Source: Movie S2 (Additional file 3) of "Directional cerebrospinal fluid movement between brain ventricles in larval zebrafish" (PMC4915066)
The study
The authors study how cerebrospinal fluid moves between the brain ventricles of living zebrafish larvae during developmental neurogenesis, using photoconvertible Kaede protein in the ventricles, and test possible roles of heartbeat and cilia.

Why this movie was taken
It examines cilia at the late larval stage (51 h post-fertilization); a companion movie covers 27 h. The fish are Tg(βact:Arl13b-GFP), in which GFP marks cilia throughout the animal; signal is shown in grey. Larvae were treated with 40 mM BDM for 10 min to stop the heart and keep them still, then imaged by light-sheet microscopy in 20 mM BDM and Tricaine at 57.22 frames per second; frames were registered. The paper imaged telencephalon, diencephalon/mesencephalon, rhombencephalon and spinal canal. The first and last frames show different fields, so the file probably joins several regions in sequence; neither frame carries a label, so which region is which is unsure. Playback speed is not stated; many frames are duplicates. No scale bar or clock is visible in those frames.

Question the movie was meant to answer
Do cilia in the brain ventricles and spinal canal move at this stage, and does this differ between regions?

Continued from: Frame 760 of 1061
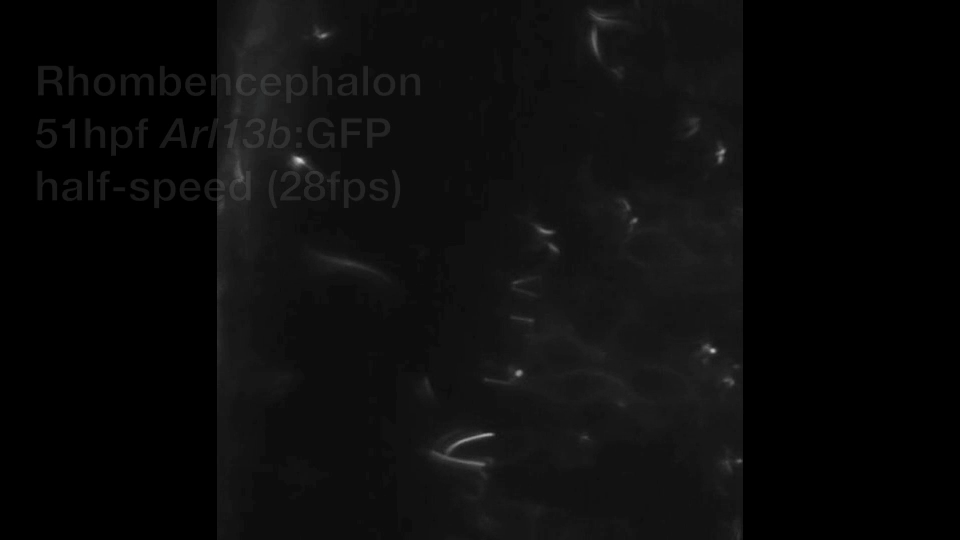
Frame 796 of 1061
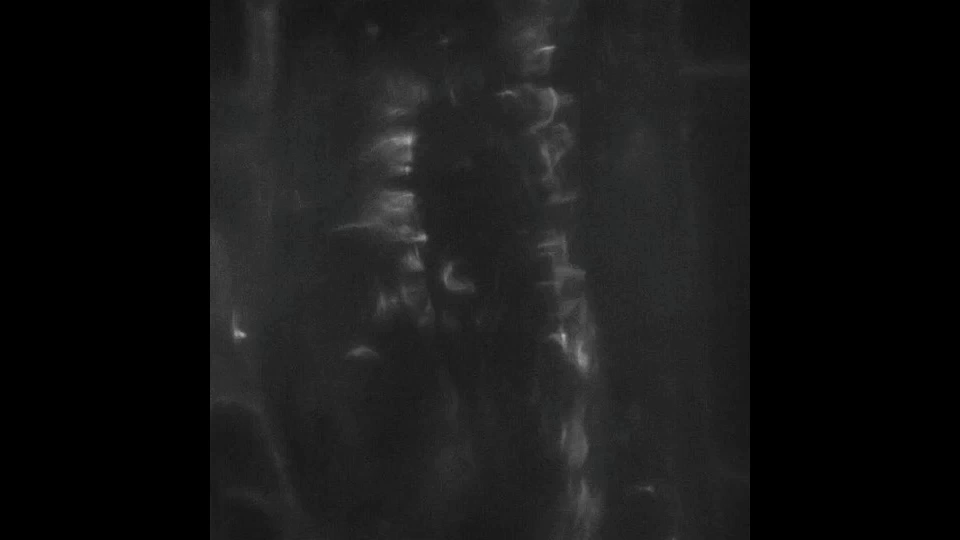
Rhombencephalic cilia stay essentially still until the field changes: the bent shaft keeps crossing its straighter neighbour, and the wall streaks hold their angles. This extends the lack of visible beating in that plane, although active patches elsewhere could be missed.

The new, still uncaptioned region carries many more cilia, in two roughly parallel rows of clusters on either side of a dark strip. It may be the spinal canal, the remaining region in the study, but another hindbrain plane is possible. In one row, several clusters have crisp, bright ends beside the strip and broaden into faint fans away from it. If the crisp ends mark anchored bases, these shafts are sweeping into a space on the outer side, and the strip may be tissue rather than lumen. The opposite row contains loops, crossed streaks and hazy tufts.

The fans suggest dynein-driven beating during a single exposure, but defocus or splayed, still bundles would look similar, and one view cannot show movement. The change in density is between regions, not growth.

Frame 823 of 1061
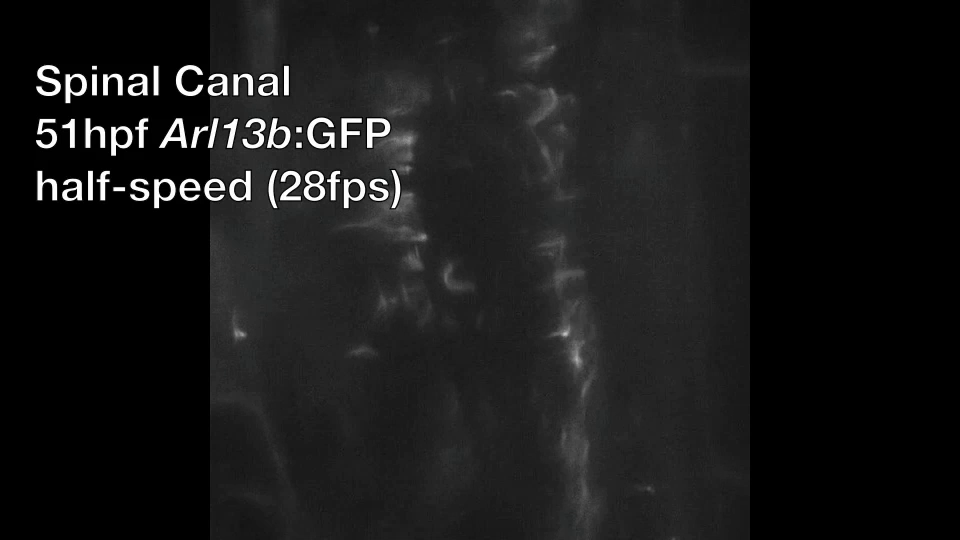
Spinal canal cilia, now identified by the caption, are beating along one row. In the row that continues lengthwise, the bright cluster partway along goes from a triangular outline to a hook, then a V, and finally a flat streak with a wavy tail. Nearer the top, a C-shaped shaft relaxes into a shallower wave and the topmost streak tilts. These changes occur at fixed sites, so dynein-driven bending of anchored axonemes is likely with the heart held by BDM. This row may be the narrow canal itself, where shafts have little room and would fold along its length.

In the opposite row, the long thin streak, most fans and the nearby crescent barely change, apart from a tiny sideways tremor that the whole field shares. I earlier took these fans as possible sweeping shafts; most of those clear of the caption look more like splayed, nearly still bundles. One is different: within the lowest fans, a faint, thin cilium flicks between two positions every few images, so it is probably beating. The few poses show no clear coordination between clusters.

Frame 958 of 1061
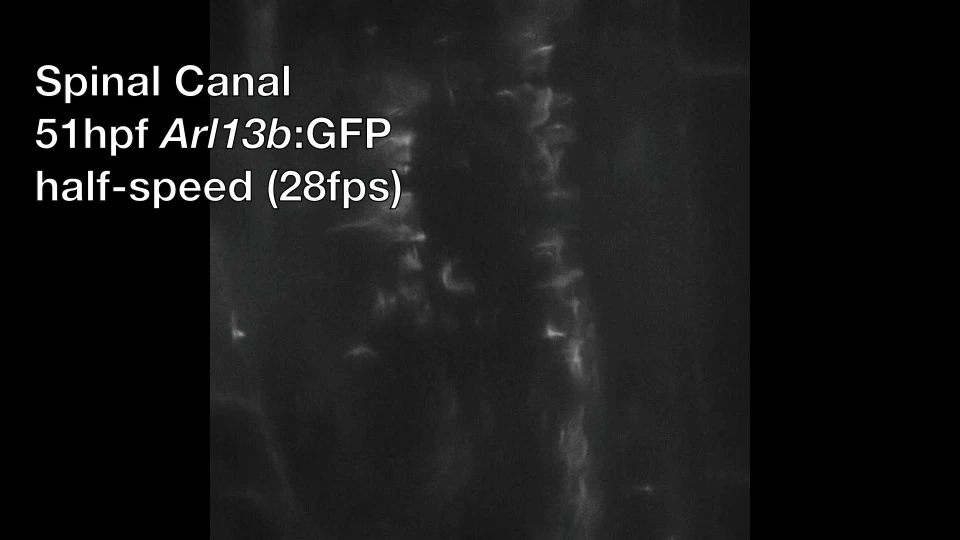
Cilia along the lengthwise row keep beating in place, and some of their poses now recur. The bright cluster partway along goes from a flat streak to an L, then a compact triangle, then back to the flat streak and finally the L, all around one site. Nearer the top, the C-shaped shaft repeatedly curls and relaxes. Returning shapes fit dynein-driven bend cycles in anchored axonemes better than drift or slow passive flexing. Below, long strands ripple, and one repeatedly stretches up beside the bright cluster toward the next group, supporting the idea of shafts folded along a narrow canal.

In 30 h zebrafish, canal cilia beat at roughly 13 to 45 per second (PMC6989091). Imaging near 57 per second would undersample the faster ones, so the rhythms seen here are apparent rates, and they give no direction of flow.

The opposite row's long streak, crescent and most of its fans hold their shapes throughout. The faint, thin cilium among its lowest fans keeps flicking from side to side about every third image. Motility is therefore concentrated in one row but not confined to it, with no obvious coordination between clusters.

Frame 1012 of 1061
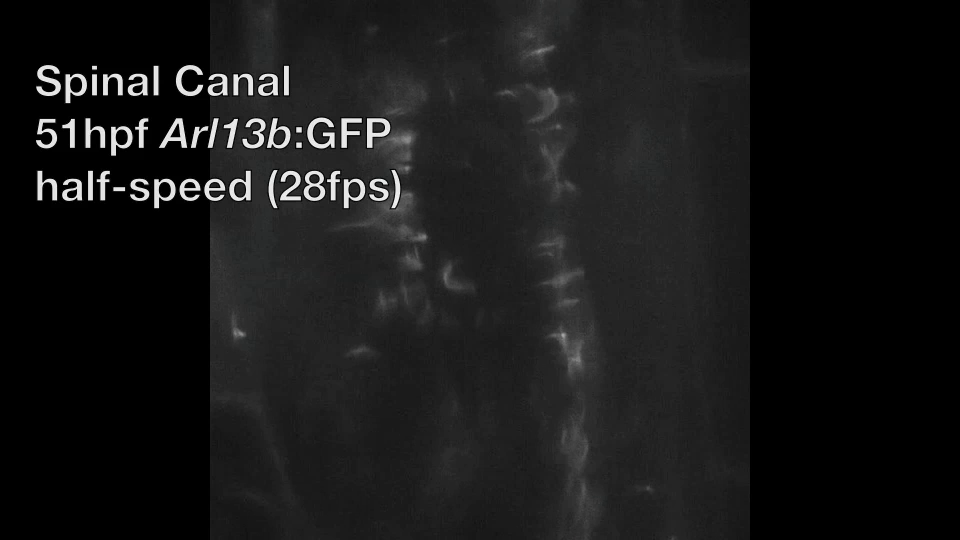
Cilia along the lengthwise row keep beating, with bending now clear at several levels. The bright cluster goes from an L to a flat streak, a wedge and a small triangle, then to a hook with a descending tail, all at one site. Nearer the top, the C-shaped shaft loosens into a slanting wave and then curls into a crisp C. Between them, a Y-shaped group closes into a loop and reopens, and a crossbar below briefly arches before straightening. Dynein-driven cycling of anchored axonemes explains these reversals best. The C returns while the bright cluster takes a different pose, so I see no shared phase.

The opposite row's streak, crescent and most fans again keep their shapes, so most of its cilia are probably immotile; the faint cilium among the lowest fans beats on. In 30 h zebrafish, beating canal cilia generate local cerebrospinal fluid flow (PMC6989091). These may do so too, since their beating persists while BDM suppresses the heart, but no tracer shows it here.

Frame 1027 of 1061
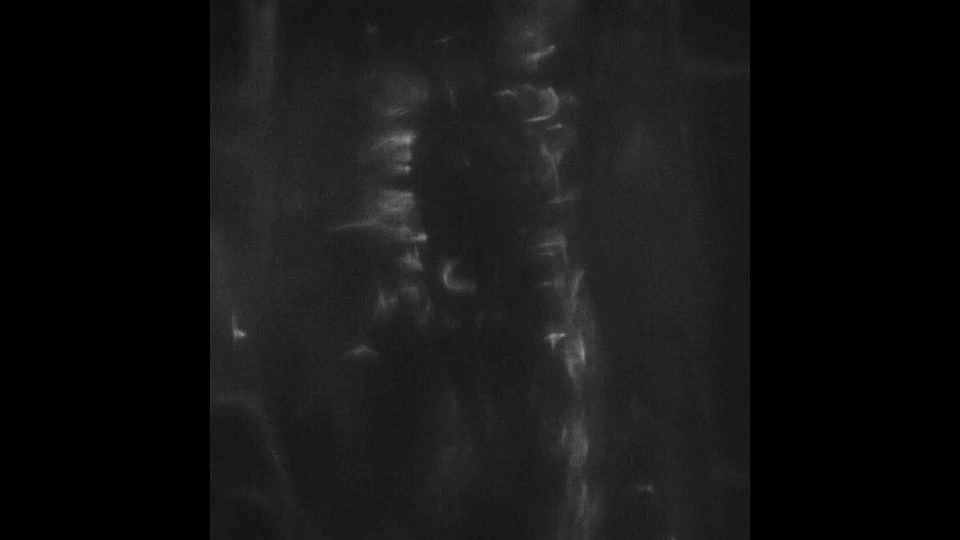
Cilia along the lengthwise row of the spinal canal keep beating from fixed sites, and one long strand now repeats an earlier movement. Beside the bright cluster, this strand stretches up toward the next group, retracts or leaves the light sheet, then stretches up again, while the cluster itself passes from a hook with a tail through V-like forms to a small triangle with a separate streak. Nearer the top, the C-shaped shaft loosens into a slanting wave and ends as a crisp, deeply curled C. Such returning shapes again fit dynein-driven bend cycles, though the sampling gives no reliable frequency.

As the caption clears, the upper part of the opposite row shows stacked cilia with crisp ends beside the dark strip and fans spreading away from it, much as when this region first appeared. That resemblance suggests splayed, nearly still bundles there too, but so few uncovered views cannot exclude beating. The long streak and crescent remain steady.

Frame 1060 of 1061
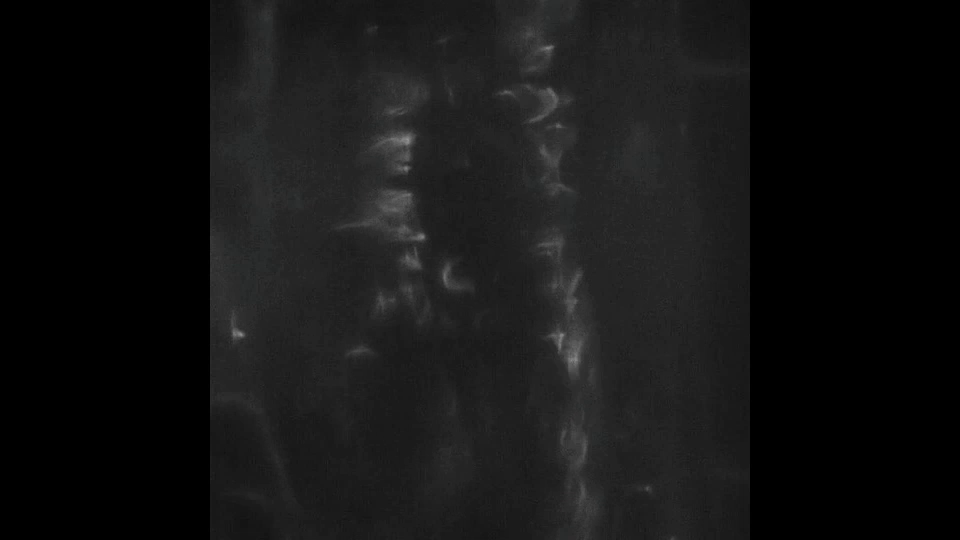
Cilia along the lengthwise row keep beating to the end, and the long strand beside the bright cluster shows a regular cycle: it stretches up, folds into short crosswise streaks, then stretches up twice more, at roughly equal intervals. Such repetition fits a dynein-driven axoneme better than passive flexing. Over this region's run the strand repeats about 13 times per second, the topmost streak 16, the C-shaped shaft 23 and the bright cluster 7. Undersampling may falsify each number, but cilia sharing one beat would share one apparent rate, so these neighbours run on separate rhythms.

With the caption gone, the opposite row's stacked fans, long streak and crescent hold their shapes in every view, which makes immotile or barely moving bundles much more likely there. The faint cilium among its lowest fans still beats, so the row is not wholly still. Across the movie, beating under BDM is clear in a very few telencephalic cilia, in many diencephalic clusters and along one spinal canal row, but not in the sampled rhombencephalic plane. Cilia therefore move without the heartbeat, in patches; whether they drive fluid is not shown.

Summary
Cells lining the ventricles and spinal canal carry cilia into cerebrospinal fluid. Arl13b-GFP marks motile and immotile cilia alike. BDM suppresses the heartbeat, so shafts that bend repeatedly from fixed sites are probably driven by axonemal dynein. The file joins four regions, so differences between them are not development over time. At the labelled half speed, each region covers only about 2.3 s of real time.

In the telencephalon (frames 1 to about 265), one long cilium under the head surface and a steep one crossing its end beat; the cluster below them only changes shape slowly, and streaks and points hold. In the diencephalon (267 to about 530), many clusters just inside the skin cycle through rods, hooks and forks. In the rhombencephalon (531 to about 796), most cilia hold still; a crossing pair, a T-shaped group and a long arc flex slowly. In the spinal canal (797 to 1061), one lengthwise row beats until the end, while the opposite row keeps its shapes apart from one faint beating cilium. Tissue drift or tremor is small and shared by still neighbours, so it does not explain the beating.

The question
Some cilia do move at 51 h, and their activity differs between the sampled planes. Recurring bends show beating in a very few telencephalic cilia (1–265), in many diencephalic clusters (267–529) and along one spinal canal row (797–1061). The rhombencephalic plane shows no beating rhythm (531–795), only slow flexing. The movie answers the first part clearly for those three regions, but the regional comparison only partly. There is one light-sheet plane per region, apparently one example of each, and beating patches of the rhombencephalon could lie outside the plane. Apparent rates of about 7 to 24 per second may be undersampled faster beats, and there is no tracer, so the images do not show whether these cilia drive fluid.

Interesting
1. Beating and still cilia lie side by side, most strikingly as two contrasting rows in the spinal canal field, with a single beating cilium in the quieter row. In 30 h embryos, ventral motile cilia of the canal outnumber dorsal ones about four to one (PMC6989091), so the rows might be opposite walls; they may instead be different cell types, or the still row may lie outside the canal. The contrast is fairly sure, its cause unknown. Test: image a *foxj1a* reporter, a lumen marker and Arl13b together.

2. Long rhombencephalic cilia bend, tilt and partly recover over tenths of a second to a second (556–760), far more slowly than the beating seen elsewhere. They may bend passively in slow flow, perhaps acting as flow sensors; weak dynein activity or tilting through the light sheet remain possible. My confidence is low. Test: track beads beside these cilia in volume imaging, with and without dynein-arm mutations.

3. Neighbouring cilia run on different rhythms: about 17 and 24 per second in the diencephalon, and about 7, 13, 16 and 23 along the spinal row. Undersampling can change each number but would not split one shared rate into several, so these cilia are probably not locked together, although some diencephalic clusters do share the 17 per second rate. Local mixing might then matter more than coordinated waves; that last step is a guess. Test: record at several hundred frames per second, map phase between clusters, and track beads with the heart stopped.

